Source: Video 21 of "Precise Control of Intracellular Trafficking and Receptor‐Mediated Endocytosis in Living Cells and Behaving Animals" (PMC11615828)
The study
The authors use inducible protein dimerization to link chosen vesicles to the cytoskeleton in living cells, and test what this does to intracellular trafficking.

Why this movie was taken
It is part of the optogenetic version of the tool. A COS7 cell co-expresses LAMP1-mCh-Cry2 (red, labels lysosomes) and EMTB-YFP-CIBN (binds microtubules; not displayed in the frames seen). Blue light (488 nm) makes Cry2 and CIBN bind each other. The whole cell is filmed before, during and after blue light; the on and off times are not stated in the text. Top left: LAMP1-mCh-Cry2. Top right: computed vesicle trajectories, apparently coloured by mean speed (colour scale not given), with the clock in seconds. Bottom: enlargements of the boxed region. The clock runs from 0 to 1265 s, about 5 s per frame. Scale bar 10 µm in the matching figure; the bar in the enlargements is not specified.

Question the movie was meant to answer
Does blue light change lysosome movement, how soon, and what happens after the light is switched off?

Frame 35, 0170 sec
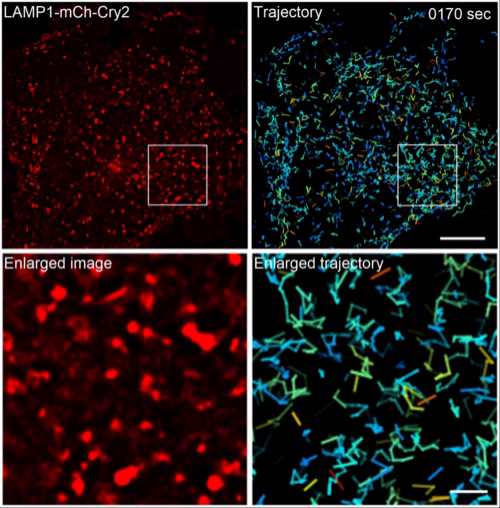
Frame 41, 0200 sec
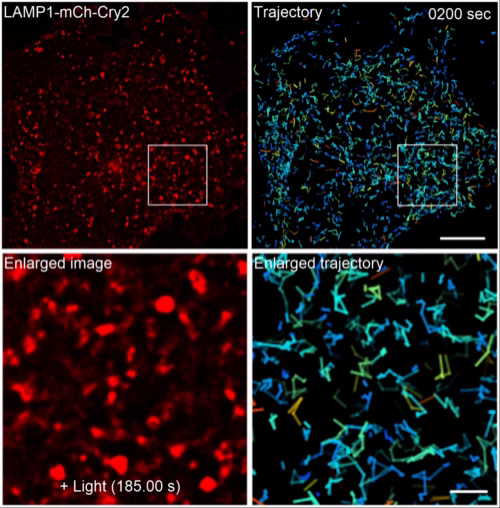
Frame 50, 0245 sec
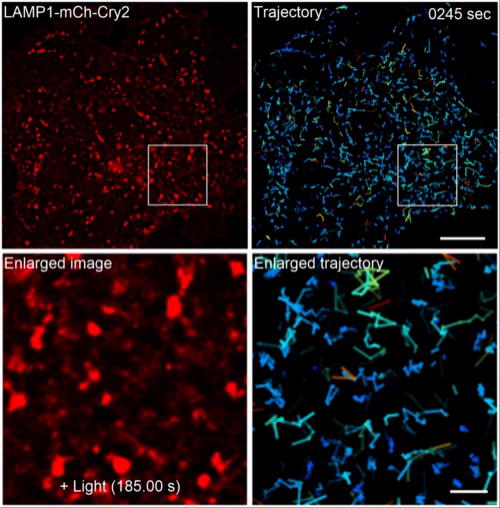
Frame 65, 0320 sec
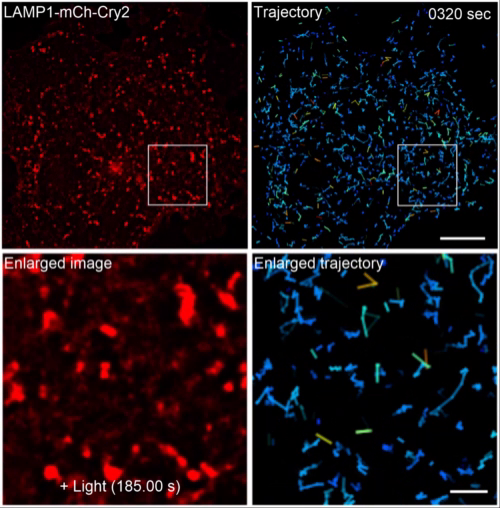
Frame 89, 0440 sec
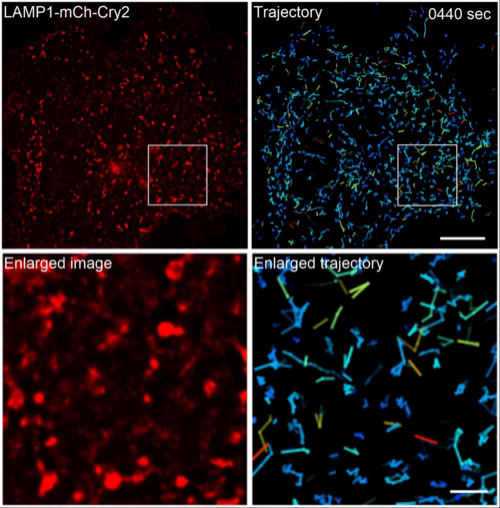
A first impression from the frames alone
Some lysosomes creep smoothly in one direction under light, as if dragged rather than anchored. Seen: by 320-325 s a curved, continuous, slow track of about 3 µm lies in the enlarged region, while most neighbours leave compact tracks. Established: EMTB exchanges rapidly on microtubules, probably within seconds. Inference: a tether with one rapidly exchanging end would act as friction, so a motor team could pull the lysosome slowly while links break and re-form. That differs from a lysosome that escaped with few links, which should move at normal run speed between stops. Drift of the underlying microtubule is another explanation.

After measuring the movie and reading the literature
Highlighted slow lysosome track is a brief run
In this one cell, the lysosome that seemed to creep slowly and smoothly while tied to microtubules by light in fact rested, moved about 3 µm in 15-20 seconds and rested again; some other lysosomes do keep a slow direction under light, for a reason the movie cannot show.

What could not be tested comes first: no sub-second imaging, no microtubule channel in this movie and no stably bound anchor. The cause of any slow motion is therefore open.

Blue light links lysosomes to microtubules and nearly halves their mean speed in this cell, from 0.064 to 0.036 µm/s, as the paper plots. The first reader took one curved blue track as a lysosome dragged slowly against slipping links.

The track is real, and a red spot makes it. But its time course, in this one event, is rest, run, rest: 0.10, 0.18, 0.19, 0.11 and 0.05 µm/s over five frames. The colour scale ends at 0.2 µm/s and links at 0.24 µm/s, so the run is fast for this display. It looks slow because colour is a mean over the track, and continuous because the trail lasts. Lysosomes faster than the cap cannot be followed.

Across the cell, directed 30 s windows are as common in light as before, 8.4%, while chance predicts 64 of the 131 in light and 106 of the 110 before. Slow-step windows exceed chance only in light to any large degree, 58 against 19, and long aligned runs do so too, 15 against 1.0. This counts against dismissing slow motion altogether. Among the brightest spots, however, the excess is 4.7% in light, 4.0% before and 5.4% in one later dark block, though lower in the others. Step lengths in the light windows are slightly more uneven than shuffled ones, so smooth creep is not shown.

Neighbours share some of the movement: 0.18 µm within 2 µm, 0.09 µm at 2-4 µm, for creeps above 1 µm. Moving microtubules may contribute.

Other movies give little support. The lit spot in Video 22 had 2 directed windows of 71, at chance, while unlit areas had 166 against 127. In Video 9 the single-FRB cell fell from 59 against 13 to 15 against 13, and the double-FRB cell was slightly above chance early and below it late. A weak step correlation remained in the single-FRB cell. The lit spot is small and the drug time unlabelled.

The paper reports incomplete immobilisation and a directed fraction that falls from about 23% to 7%. A slipping anchor that slows motion is known in vitro. I conclude that the named track is residual stop-and-go movement made to look slow by the display; friction remains possible at about 12%, and the light-phase excess in this cell stays unexplained.

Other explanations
1) Frictional drag by exchanging EMTB links (about 12%). For: the slow directed excess and step correlation in light; smaller steps in directed windows (0.29 vs 0.38 µm per 5 s). Against: no steadiness; no late or lit directed excess in Videos 22 and 9. The premise of fast exchange is untested: the FRAP legend gives 62.9% as mobile fraction, the main text calls 62.9% immobilized.
2) Carriage by moving or bending microtubules or local flow (about 18%). For: neighbours move along the creep direction in light by 0.179±0.041 µm within 2 µm (n=147) and 0.093±0.018 at 2-4 µm (n=809); 30 s direction correlation at 2-4 µm is 0.063-0.036, a little above pre (0.021, -0.029). Against: the <2 µm value is similar in the dark (0.13-0.25); the shares are under about 18% and 9% of a >1 µm creep; only 11% of 101 light creeps with neighbours had them moving more than half as far. One lysosome on one moving microtubule is not excluded.
3) Tracker identity swaps or mislinks (about 10% as main cause of the population contrast). For: dense spots; my linker swapped identities at f60. Against: the named spot moves visibly in red.

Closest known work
Nearest opened: PMC5992172 (passages): kinesin-14 with a diffusible tail anchor slides microtubules at 60 instead of 270 nm/s in vitro; same slipping-anchor idea, but the slipping part is the motor's own anchor and there is no cargo or light tether. PMC11615828 (source, passages): same movie; reports residual speed and a remaining directed fraction, not creep. PMC13015778 (passages): review proposing that tethered cargo co-migrates with moving microtubules; bears on rival 2, no tethered-lysosome data in the passages read. Abstract only: PMC12937800 (pause-and-run vesicles with motor-driven pauses), PMC12407084 (Ndc80 frictional sliding). Left as possibly new: only the unexplained slow directed excess in this cell during light.

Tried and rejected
Global drift and repeated frames as cause: rejected. Coherent local flow as main cause: too small on average, not excluded for single microtubules. Light-specific persistence: present in all-spot and slow-step measures, less clear in bright spots; partial masking by dark-phase mislinks is my inference. My automatic link of the named spot failed at f60, so I used peak positions. Searches for slow tethered lysosome motion found no direct match.

